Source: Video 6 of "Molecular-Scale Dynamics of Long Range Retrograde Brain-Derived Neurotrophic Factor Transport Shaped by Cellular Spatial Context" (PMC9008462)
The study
The authors grow dorsal root ganglion neurons from E14 rat embryos in microfluidic chambers that separate axon endings from cell bodies. They add BDNF bound to quantum dots (BDNF-QD, 250 pM, 10 min) to the axon endings and track individual dots in live cells at 37°C for up to 2 h.

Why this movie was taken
It examines cases with more than one BDNF-QD on a single axon, imaged about 90 min or later after adding the probe. White spots are QD655 fluorescence; axons are not separately labelled. Widefield epifluorescence, one fixed z plane, about 17 frames per second. Single panel, axes in µm, frame number and time printed above (20.8 to 97.6 s). Coloured lines are software tracks; the colour bar is labelled "Sequence" 1 (red) and 2 (cyan), not explained in the paper. Some frames may have a background that combines many time points, so spots appear as streaks. The region is probably axons in the cell body compartment, but this is not printed.

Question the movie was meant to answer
How do BDNF-QDs on the same axon move, and how do their positions relate to each other over time?

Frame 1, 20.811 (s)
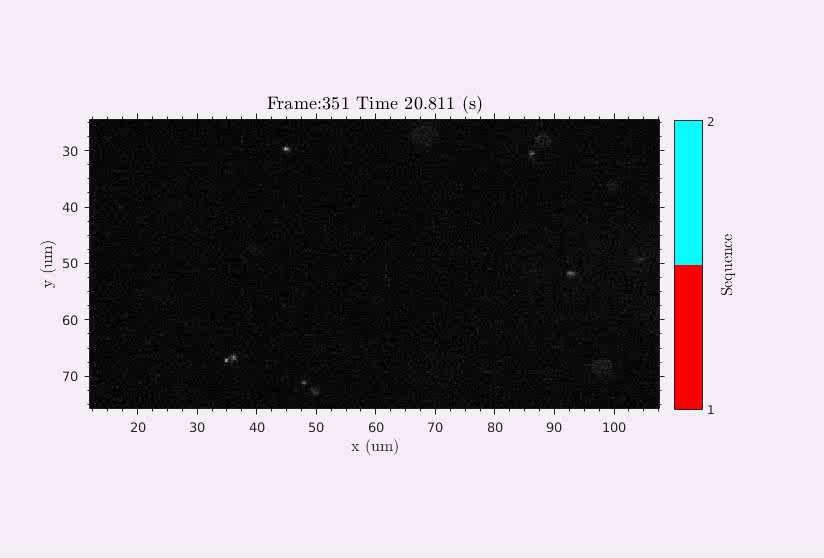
Sensory neurons are carrying BDNF, taken up at their axon endings, back along the axon toward the cell body. In other work, BDNF binds TrkB (and p75NTR) at the terminal, the complex is endocytosed, and dynein pulls the signalling endosome along microtubules toward the soma, with pauses and brief reversals when motors detach, meet obstacles or are opposed by kinesin. Only the axon endings received the probe, so a BDNF-QD in the cell body compartment, if that is the region here, must have travelled through the axon, probably inside an endosome. The test is whether cargoes sharing one axon move independently or influence each other, for instance by following the same path, stalling together or joining.

About 90 min or more after the 10 min pulse, the axons hold only a sparse load: a handful of sharp puncta are scattered over roughly 95 by 50 µm. Two puncta lie about 1 µm apart and another pair about 2–3 µm apart, so these could be neighbouring endosomes in one axon, though the unlabelled axons could equally be adjacent ones. Broad, dim discs are probably QDs outside the focal plane. No tracks are drawn yet, and one frame cannot tell moving cargo from paused cargo.

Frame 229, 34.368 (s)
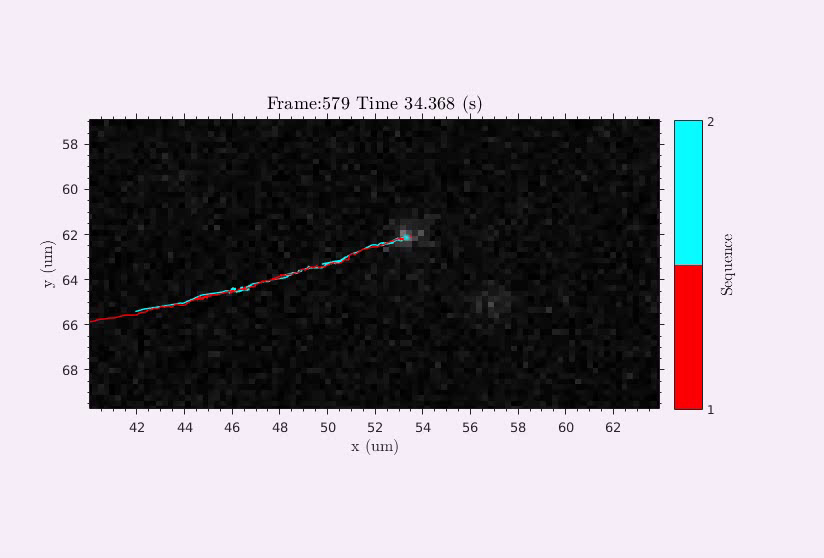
Two BDNF cargoes travel in the same direction along what is almost certainly one axon. The close pair flagged earlier is the one that moves: the rear cargo catches the waiting leader by about 21.7 s, both leave within about half a second, and their tracks overlie each other along a narrow path for more than 10 µm.

The pair covers about 17 µm in 13.5 s, averaging roughly 1.3 µm/s. It sprints at about 3 µm/s around 23–25 s, stalls almost together about 2 µm apart until 27.7 s, advances in short steps until about 31 s, runs at 1.5–2 µm/s, and stops again near 34 s. In other work, retrograde endosomes in sensory axons run at 0.25–5 µm/s (PMC4674899), so dynein-driven transport fits, with stalls from motor detachment or crowding.

The gap is not fixed: about 2 µm at 32.2 s, it closes by 34.4 s as the rear cargo catches the slowing leader. That argues against one rigid endosome carrying both QDs. They now overlap within the optical limit, so fusion, tethering or passing remain possible; the tracks swap lead as the spots meet near 33.3 s, which may be a tracker identity swap.

A spot nearby blinks without advancing, as QDs do. Other QDs, several out of focus, advance along lines at an angle to this path at about 0.5–2.5 µm/s, so other axons probably carry BDNF too.

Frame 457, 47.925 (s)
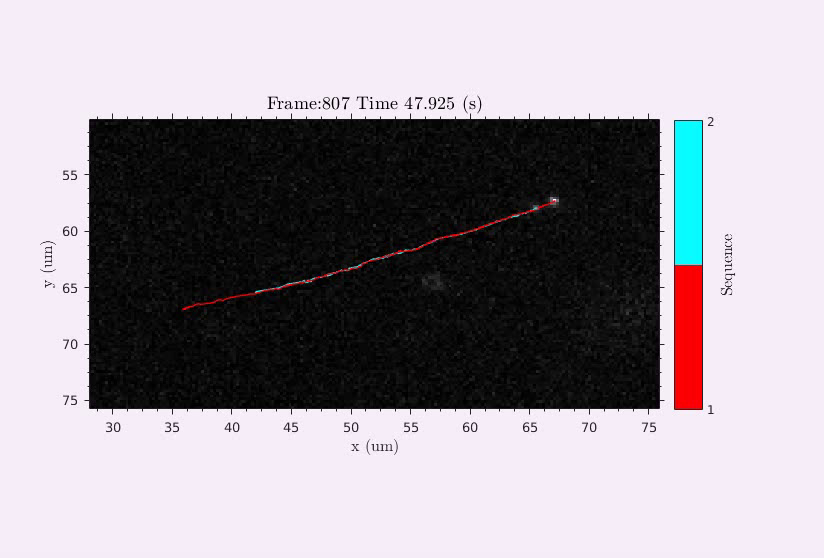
The two BDNF cargoes separate again, so the overlap at 34.4 s was an encounter and not a lasting fusion. By 36.5 s one has run about 1.7 µm ahead while the other has barely moved, showing that each can engage its motors independently.

Both then continue the same way along the same path, probably on one axon, covering about 14–15 µm in 13.5 s (roughly 1.1 µm/s). The front cargo averages about 1.6 µm/s until 41.2 s, and the rear one keeps pace. The gap closes below the optical limit around 38–39.5 s, reopens to about 1.8 µm by 41 s, then shrinks to about 0.8 µm at 42.7–43.2 s. This time the leader stops and slips back about half a micrometre while the follower creeps up. Both resume at 1.1–1.4 µm/s and nearly stop together from about 47 s, 1.8 µm apart. A leader that halts when the gap is wide suggests loose coupling or a local axonal constraint, though chance synchrony remains possible.

The tracks exchange lead near 38 s and again near 43 s. The spots cannot be separated at the first exchange, so passing on parallel microtubules is possible there. At the second they stay resolved and keep their order, so a tracker identity swap is more likely.

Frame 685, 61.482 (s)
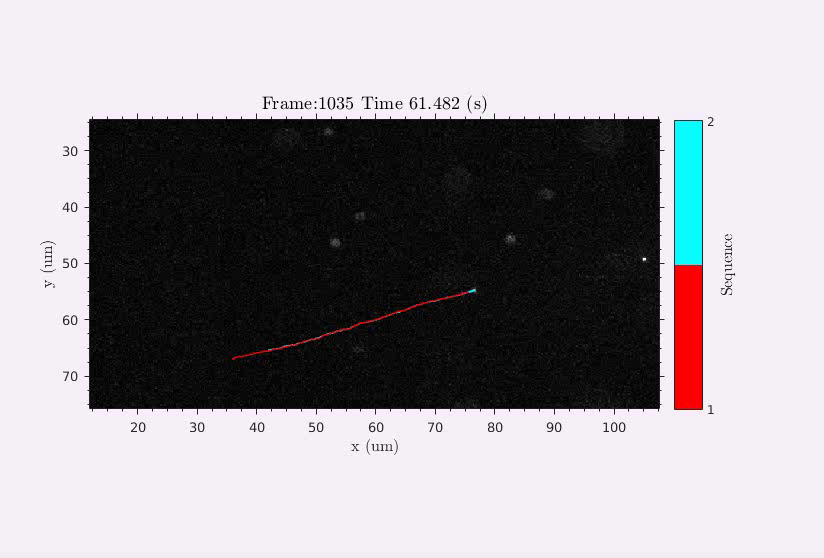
The two BDNF cargoes keep travelling together along the same path, but less steadily, averaging about 0.7 µm/s. They stay almost still about 1.8–2 µm apart until 49.3 s, when the follower moves first and reaches the leader by about 50.5 s. Both then run, the front position advancing at about 1.5 µm/s until 54.6 s. The gap reopens to about 1.4 µm in between and closes again around 54.6 s, so two more encounters end without lasting fusion.

The follower then stops at 54.6 s, while the leader runs on about 2 µm and stops near 56.3 s. Over the next two seconds the leader slips back about 1 µm toward the stationary follower. Both step forward around 59–60 s, and the follower slips back about 1 µm by 61 s. The spots stay separate through most of these slips, so the reversals are probably real: dynein may lose its grip, kinesin may oppose it, or a stretchy link may pull the leader back. The leader had already passed the place where the follower stopped, so a single fixed obstacle does not explain the halt.

The second track leads by about 51.3 s and is still ahead at 61.5 s. The spots are unresolved at the moment of exchange, so one may have passed the other on a parallel microtubule, or the tracker may have swapped them.

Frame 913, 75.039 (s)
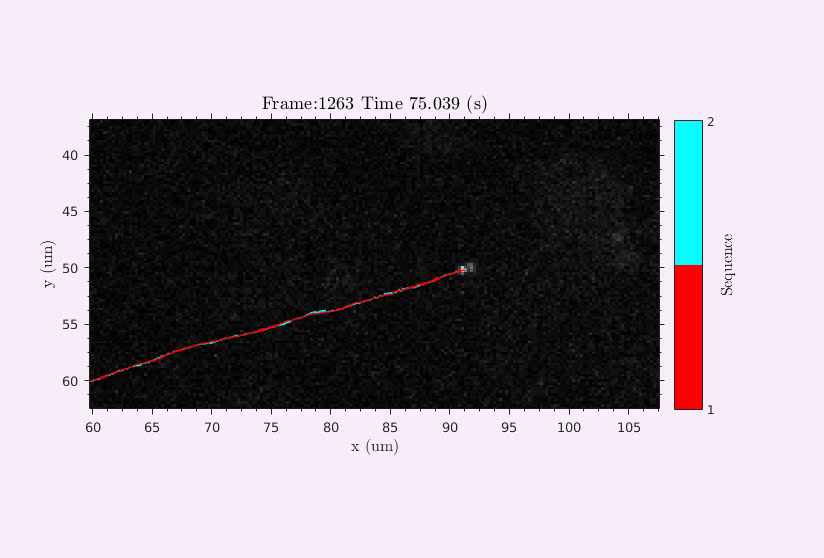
The two BDNF cargoes escape the near-stall and run on along the same path, about 16 µm in 13.5 s (roughly 1.2 µm/s), so whatever held them was temporary. The front position advances at about 1.3–1.6 µm/s until 68.4 s, then slows to 0.6–0.9 µm/s, consistent with retrograde motors meeting intermittent resistance.

The gap is about 1.7 µm at 72.7 s and 0.6–0.7 µm at 75 s as the follower again closes on a slowing leader. This repeated bunching fits separate endosomes meeting shared local constraints or linked by loose coupling.

The second track leads at 63.6 s, but the first leads by 66.0 s. The spots overlap for about a second and a half in between, so either a pass or an identity swap could have happened. Near this exchange the second track bows sideways by a few tenths of a micrometre, hinting at a neighbouring microtubule, though faint spots are localized little better than that. By 75 s the dimmer spot is in front, where the brighter one had led. The brightness reversed at about 73 s while the two spots were well over 1 µm apart, so this is QD blinking and not another pass.

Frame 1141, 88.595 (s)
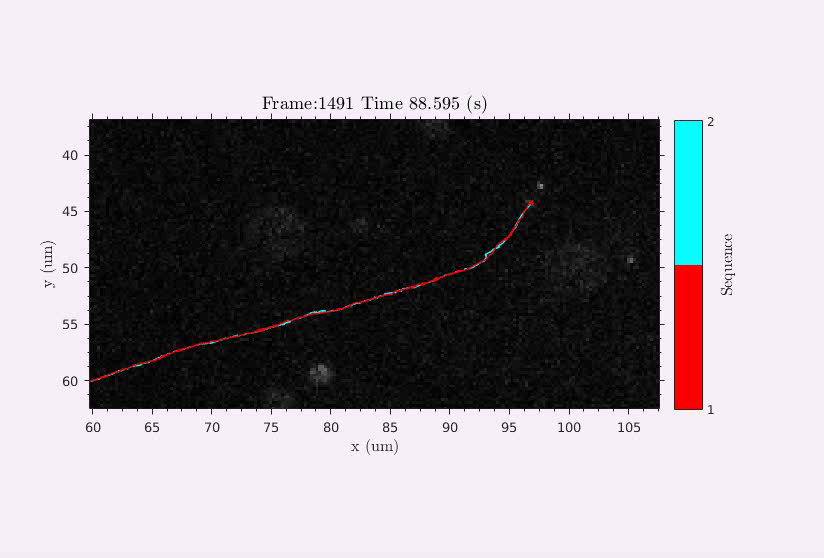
The BDNF cargoes turn with their path, which probably traces a bend in the axon, and slow to about 0.6–0.7 µm/s on average. The leader enters the turn at about 1 µm/s, then makes no net progress between 79.6 and 81.7 s. It slips back about half a micrometre at 80.3 s and recovers while the follower creeps up, so the gap shrinks from about 1.8 to 0.9 µm, and near 83 s the two are barely resolved. Microtubule crowding at the bend could hold the leader, and a loose link could draw it back.

The leader then runs ahead at about 1.4 µm/s from 83 to 86.4 s, reopening the gap to about 1.8 µm. The front spot beyond the drawn tracks emerges directly from the end of the second track near 84.5 s, so it is one of the pair that the software stopped linking, not a new stationary QD. It does not stay put: by 87.2 s it slips back about 1 µm to touch the follower, and by 88.1 s it is again about 1.6–1.8 µm ahead. The follower holds nearly still. Separation, recoil and renewed separation without lasting fusion fit two motor-driven cargoes that cannot part freely. The second track's small sideways step at the bend falls where its spot is faint, so it is probably localization error.

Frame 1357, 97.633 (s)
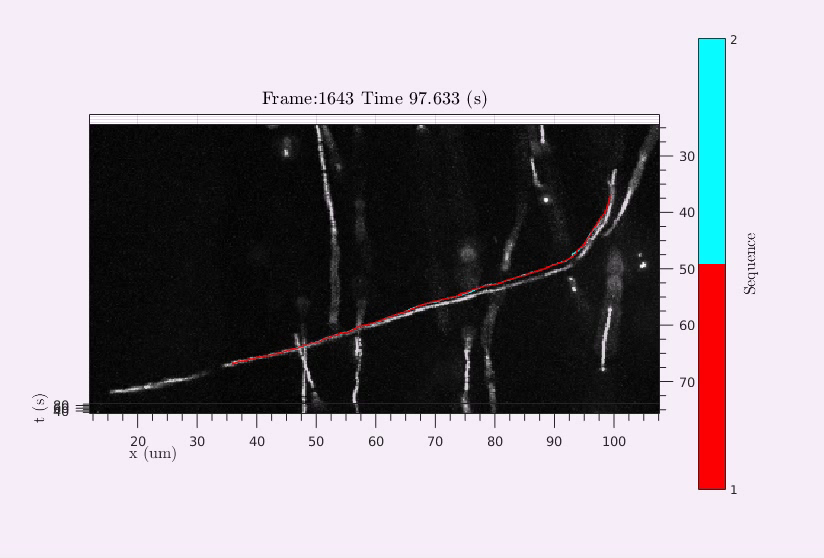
The two BDNF cargoes clear the bend, then bunch again. The front spot beyond the tracks keeps advancing with the follower. The pair creeps until about 89.3 s, then speeds to roughly 1 µm/s until 92.6 s, with the gap varying between about 0.8 and 2 µm. At its widest, the leader stops and slips back about 1 µm by 93.6 s while the follower holds nearly still, and from 94.3 s the two are hard to separate. By 96.7 s they are apart again by about 0.6–1.2 µm, so this contact too shows no lasting fusion. A leader that recoils when the gap reaches about 2 µm suggests a loose link, though kinesin or slipping motors could also pull it back.

The closing time projection shows one narrow path extending beyond both ends of the tracks, consistent with a single axon; the lateral offset of the tracks comes from the tilting view. Other QDs also trace narrow paths, many at steep angles to this one, and one runs off along such a path at about 1.6 µm/s from 92 s, so neighbouring axons are probably carrying BDNF as well.

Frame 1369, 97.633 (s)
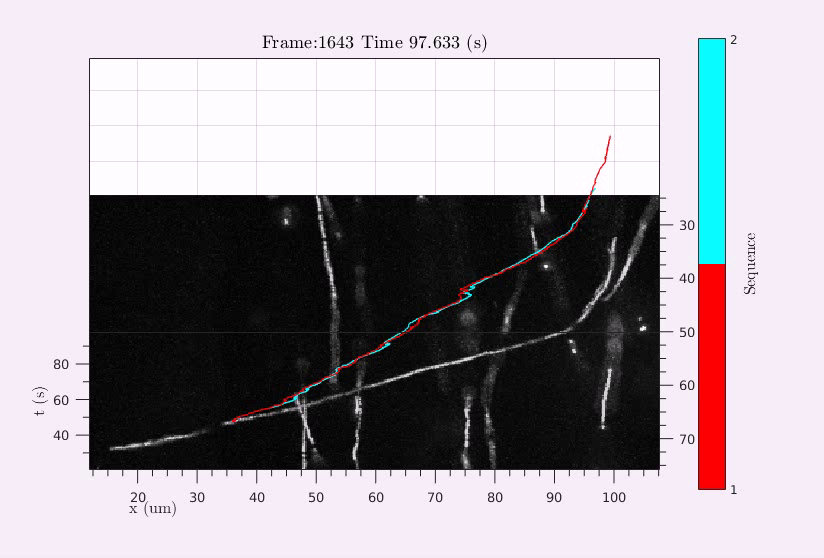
No new transport happens here: the clock stays at 97.6 s while the plot tilts to turn the finished tracks into a space–time trace. Seen this way, the two BDNF cargoes behave as a loose convoy. Their tracks run side by side and cross several times, covering roughly 70 µm in about 77 s (averaging about 0.9 µm/s), with runs in one direction broken by shared slow phases. The repeated opening and closing of the gap fits separate endosomes, each probably with its own motors, meeting the same resistance in one axon or joined by a flexible tether.

The strongest jitter falls at the long halt around 55–61 s, where each track zigzags by about 1 µm. In the live images the spots were separate during most of these slips, so they probably record real brief reversals, as when dynein loses grip or kinesin opposes it. The lead exchanges are different: they fall where the spots lie within about 1 µm or merge, so tracker identity swaps could produce them and overtaking is not shown.

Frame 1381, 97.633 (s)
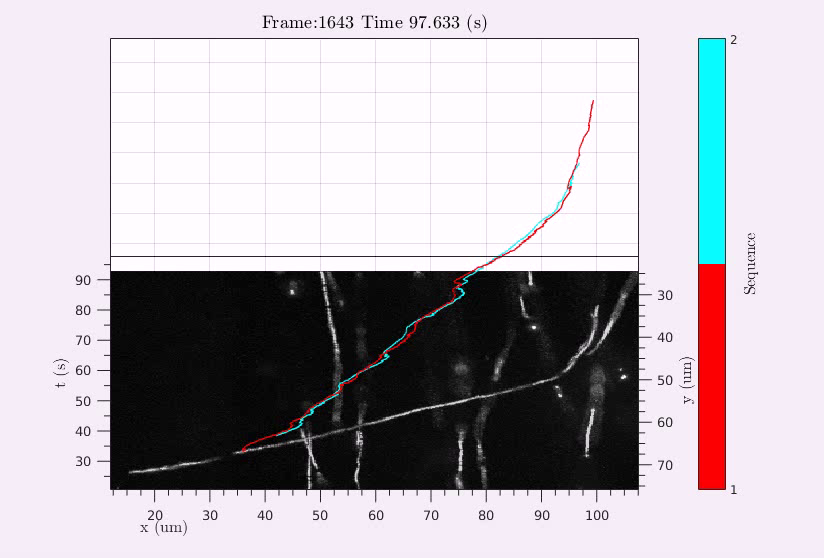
No new biology is recorded here: the clock is still at 97.6 s, and further tilting only spreads the finished tracks along the time axis. The two BDNF cargoes now look like a convoy that advances in steps, with runs in one direction broken by short steep segments where both slow at nearly the same places. The steepening at the end partly reflects the axon's bend, so it overstates the slowing.

The tracks run separately for stretches, most clearly after the halt at 55–61 s, when the first leads into the bend. About half of the crossings lie at or near slow phases and the rest within runs. Cargoes might pass each other while one is held up or on the move, but bunched spots are also where the tracker most easily swaps identities. The second track also starts later and ends sooner, so only the first spans the full distance. Separate endosomes still fit, held together by shared resistance or a flexible tether.

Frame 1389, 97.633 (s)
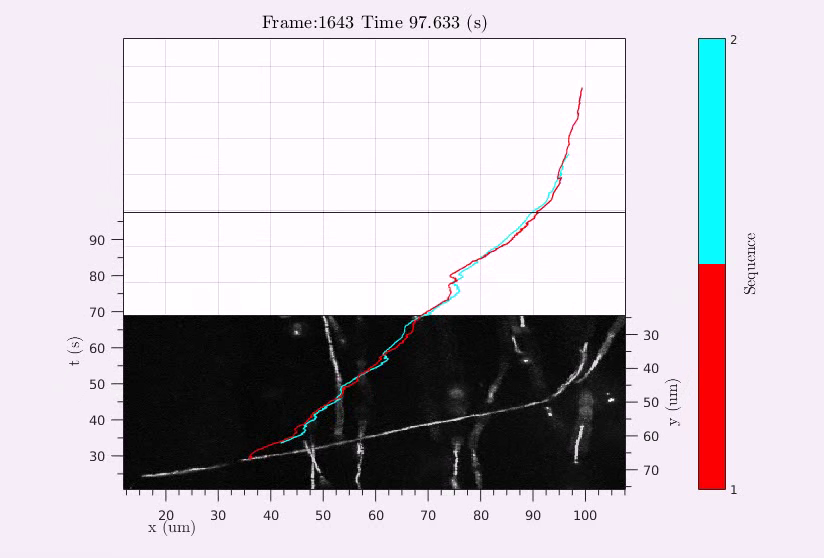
No new transport is recorded, since the clock is still at 97.6 s, but turning the tracks further toward time shows that the two BDNF cargoes really paused at about 55–61 s. Both tracks become nearly vertical there, with small backward excursions, while the axon's path is straight, so a turn out of the plotted direction cannot explain the halt. The second track stops later and farther along than the first, so the rear cargo halts before the front one. It is therefore not simply queuing behind a blocked leader. The gap varies below about 2 µm while they are held, then both leave together on one of the fastest sustained runs. A constrained stretch of axon or a flexible tether fits better than one point obstacle.

Paths traced by other QDs cross or line up with this axon near the pause and near two earlier slow spots. Contact with crossing axons might locally narrow or deform this one, but that is a guess: the cargoes also slow away from crossings and pass others quickly.

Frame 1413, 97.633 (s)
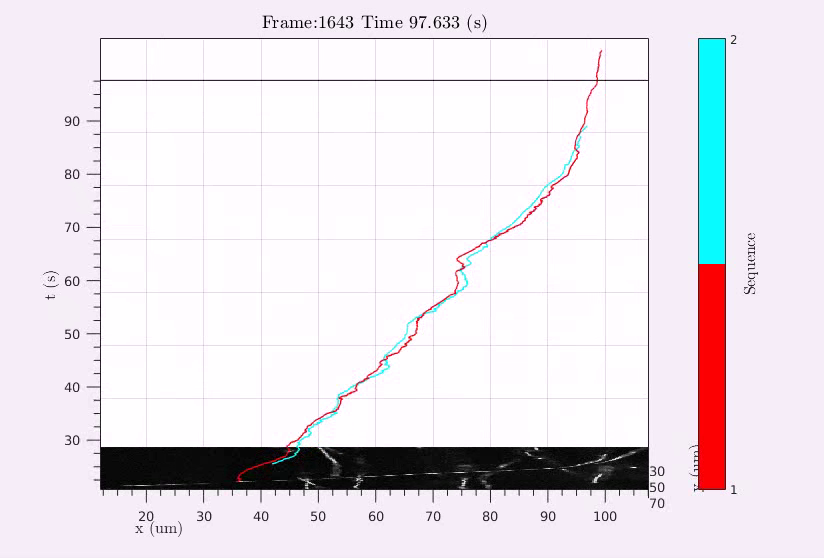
No new transport is recorded; the clock is still at 97.6 s, but the view has turned nearly edge-on and the tracks now read almost as a kymograph. The two BDNF cargoes move in a stop-and-go rhythm, with runs of roughly 1–2 µm/s broken by slow phases of a few seconds, at about 26–29, 34–36, 41–43, 46–50 and 55–61 s. This fits motor-driven transport that repeatedly loses and regains its grip. The flattening past the bend is partly geometric, because the axon turns out of the plotted direction.

A single point obstacle should stop both cargoes at one place in succession. Instead, at 46–50 s they stall at nearly the same time, 1.5–2 µm apart, and in the longest halt the rear cargo stops first, short of where the leader stops. That shifts weight away from a follower blocked behind its leader and toward loose coupling or a constrained stretch of axon a few micrometres long. The changing gap and brief opposing movements still argue against one rigid carrier.

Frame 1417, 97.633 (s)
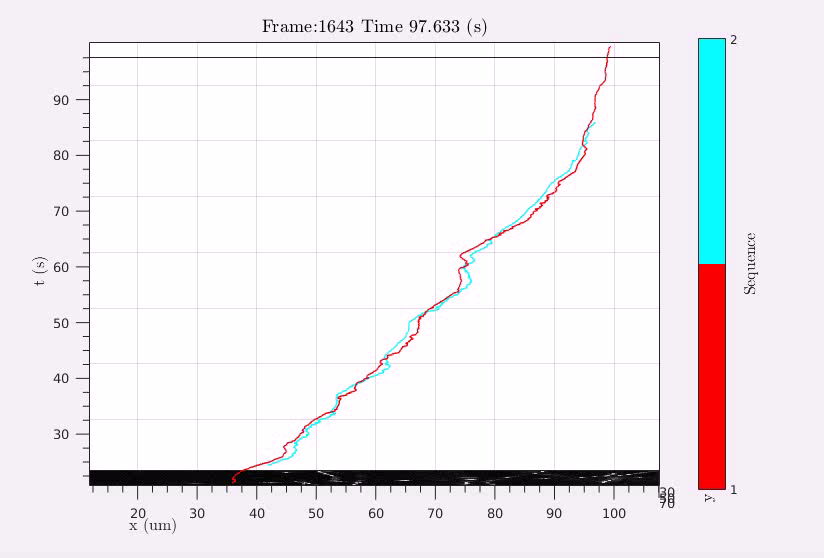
No new transport is recorded, since the clock is still at 97.6 s, but the nearly edge-on view gives an almost true position–time trace, with times read to within a second or two. The two BDNF cargoes stay within roughly 2 µm of each other for about 55 µm, although both keep switching between runs of 1.5–3 µm/s and stops of a few seconds. Two endosomes stopping and starting independently should probably have drifted many micrometres apart by then. The gap also seems to have a ceiling: when it is wide, the leader slows or slips back and the follower moves faster, and when it is narrow, the leader is the faster one. That shifts weight toward loose coupling, such as a short flexible tether, over repeated shared holdups. This pair may, however, have been chosen because it stayed together.

At about 26–28 s both cargoes stall almost simultaneously, about 1.5–2 µm apart, after the opening sprint. The changing gap still rules out a rigid link, and crossings remain open to identity swaps.

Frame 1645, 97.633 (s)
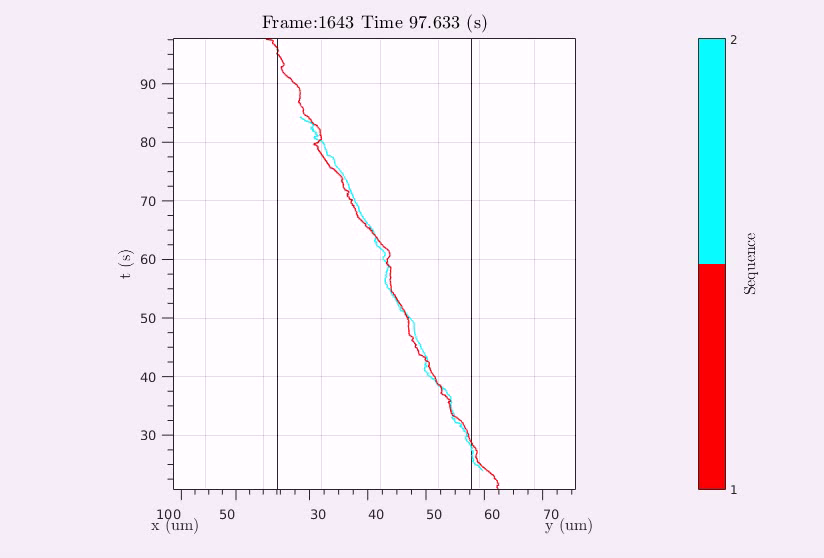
No new transport is recorded, since the clock is still at 97.6 s, but circling the finished tracks separates real slowing from the axon's turn. Seen along the second spatial axis, the BDNF cargo keeps advancing past the bend, gaining roughly 8 µm from about 80 s to the end. With its smaller shift along the other axis, that is about 0.5 µm/s, so the late flattening was largely geometric, but the cargo does travel slower than its overall average of about 0.9 µm/s. The long halt that ends at about 61 s persists from several angles, confirming a true stall.

When the view runs more nearly along the axon, the gap between the tracks almost vanishes. The cargoes are therefore separated mainly along their path, which supports one axon, though tightly bundled axons could look the same.

At the bend, around 80 s, the first track steps back by nearly 1 µm before continuing. In the live images the front spot itself backed up by about half a micrometre before touching the follower, so a brief reversal is likely. The second track jumps forward at the same moment, so part of the step is probably an identity exchange.

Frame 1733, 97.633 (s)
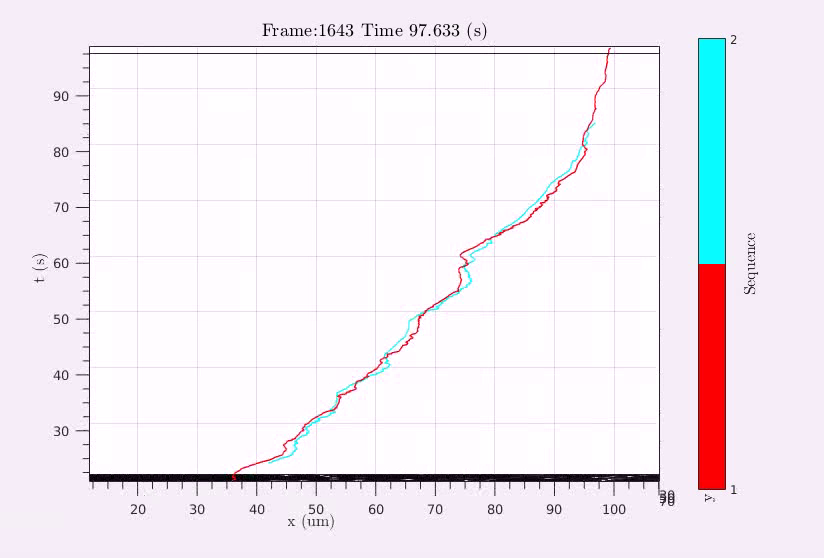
No new transport is recorded, since the clock is still at 97.6 s. The finished tracks now project almost along the straight axon, giving a near-true kymograph until the bend. The BDNF cargoes share one stop-and-go pattern: an opening sprint of about 2 µm/s, a stall of roughly 6 s from 55 to 61 s, and then a run of about 12 µm in 6–7 s (nearly 2 µm/s), consistent with dynein regaining its grip.

During the long stall, the second track slips back about 1 µm while the first holds almost still, and the first steps back similarly just before both leave. The two spots were separately visible during most of these slips, so the alternating reversals are probably real and argue against a rigid link.

At least two track crossings, at about 51 and 64–65 s, fall within fast runs. If real, they are overtakings on the move. The spots could not be told apart at either moment, however, so no pass was actually seen, and identity swaps are at least as likely. Viewed down the axon, the tracks nearly coincide, so any neighbouring microtubule must lie very close.

